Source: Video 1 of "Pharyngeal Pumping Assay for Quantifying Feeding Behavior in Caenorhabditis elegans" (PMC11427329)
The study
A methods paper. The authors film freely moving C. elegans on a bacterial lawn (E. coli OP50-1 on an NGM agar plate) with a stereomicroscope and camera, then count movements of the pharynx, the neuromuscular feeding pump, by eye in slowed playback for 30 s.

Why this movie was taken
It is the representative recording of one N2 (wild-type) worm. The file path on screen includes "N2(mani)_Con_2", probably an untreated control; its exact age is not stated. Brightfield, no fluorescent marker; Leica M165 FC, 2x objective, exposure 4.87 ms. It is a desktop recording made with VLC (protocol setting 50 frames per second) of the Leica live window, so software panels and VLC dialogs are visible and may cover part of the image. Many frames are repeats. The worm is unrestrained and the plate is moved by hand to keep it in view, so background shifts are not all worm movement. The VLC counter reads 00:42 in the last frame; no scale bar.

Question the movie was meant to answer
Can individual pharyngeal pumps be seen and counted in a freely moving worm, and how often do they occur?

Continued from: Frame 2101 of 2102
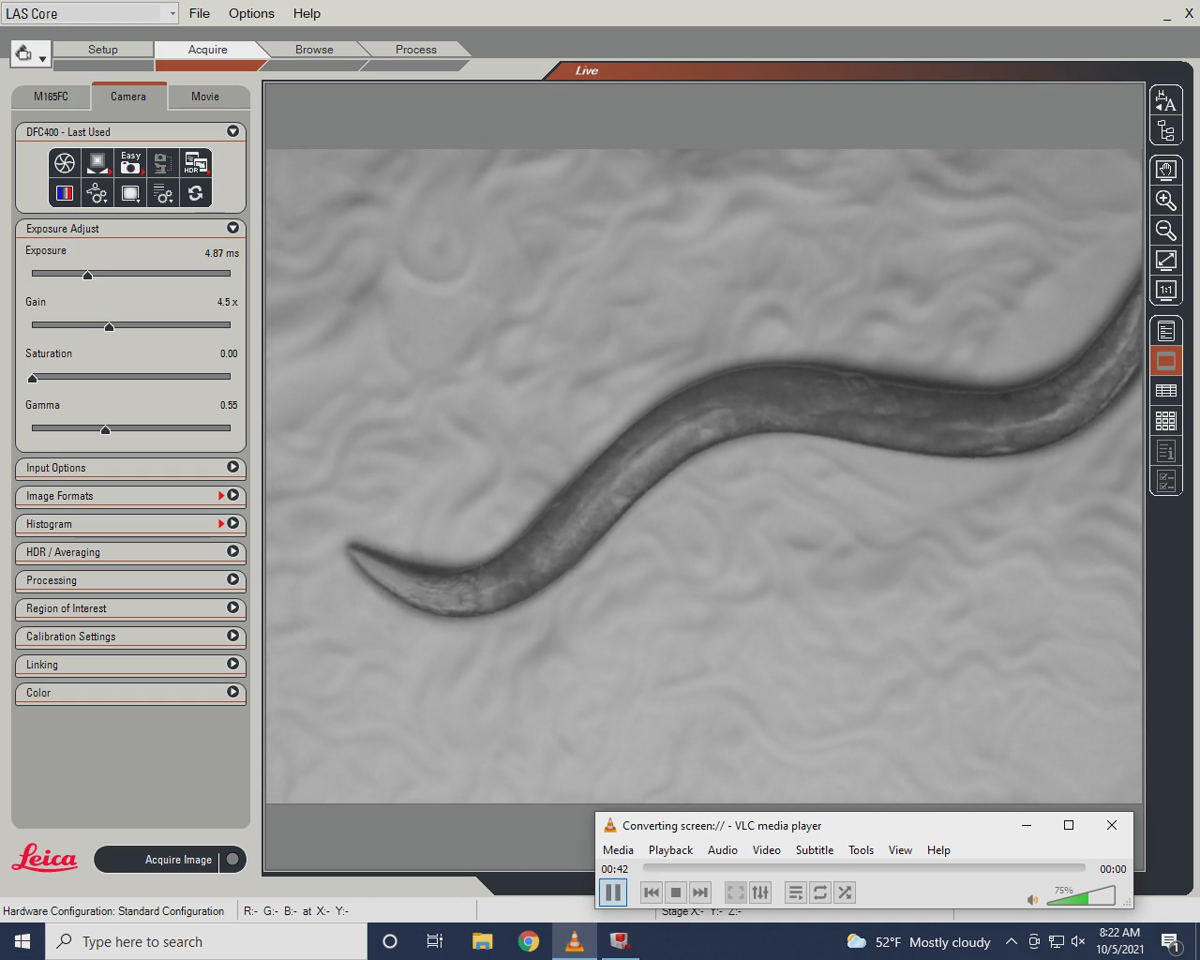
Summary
The worm couples two muscle systems: the pharynx draws in, traps and crushes bacteria, while body-wall muscle carries the animal across its food. From other work, pharyngeal neurons pace pumping, and head and ventral-cord motor neurons with stretch sensing drive crawling.

The worm crawled forward from the start, passing bends from head to tail. It stopped from about 3.3 to 5.3 s, slipping back by about a quarter of a body width while its head kept moving. Bends then returned about every 4.2 s, with steady propulsion near 2 body widths per second until about 20 s. The worm slowed again at 20–22.5 s. It slowed in steps after its nose met eggs from 25.4 s, nearly stopped beside a second egg near 28 s, and passed it by 29.6 s without reversing. A shallow extra wave near 32 s lengthened that cycle to about 5 s, and the next took a little over 4 s. Through cruising and stalls alike the grinder kept a similar rhythm. Dark particles entered the corpus near 2.6 and 32.8 s and were moved back in hops.

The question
Yes. Pumps can be seen in a freely crawling worm and occur about 4.2 to 4.8 times per second, typically 4.5, or roughly 135 in 30 s if the rate holds. With the terminal bulb held still, the grinder (for example in frames 81, 876 and 2081) changes shape at this rate, while the intestine behind it shows little or none of it. The particle in the corpus, between frames 129 and 229, gives an independent estimate: its clearest jumps come about 0.24 s apart, or 4.2 per second.

The rate was sampled at 12.5 views per second, so it assumes pumping below about 6 per second, as known for this animal. The rhythm stands out clearly in only about a third of the 2 s windows. Elsewhere the bulb rolls, curls or fades, so gaps in the count do not show gaps in pumping.

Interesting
First, pumping continued near 4.4 to 4.6 per second when crawling stopped (near 4–5, 21 and 28 s), so feeding and propulsion ran separately. I am fairly sure of this. It fits a pharynx with its own largely independent neurons (PMC4791602). Filming pumping and speed together in many worms could show whether any slow coupling exists.

Second, each particle appeared just after the nose tip darkened, then shuttled before moving back; the first made one half-body-width jump into mid-pharynx. It could be food, or a small air bubble swallowed at the surface film. Confidence that it lay inside the pharynx is high, but its identity is uncertain. Fluorescent bacteria or beads could decide.

Third, the worm slowed as its nose met eggs (frames 1265–1411), then continued. Touch may have slowed it without triggering escape, but similar slowing occurred at 3 and 20 s without contact, so confidence is low. Compare many encounters with eggs or inert beads in wild-type and nose-touch-defective worms.

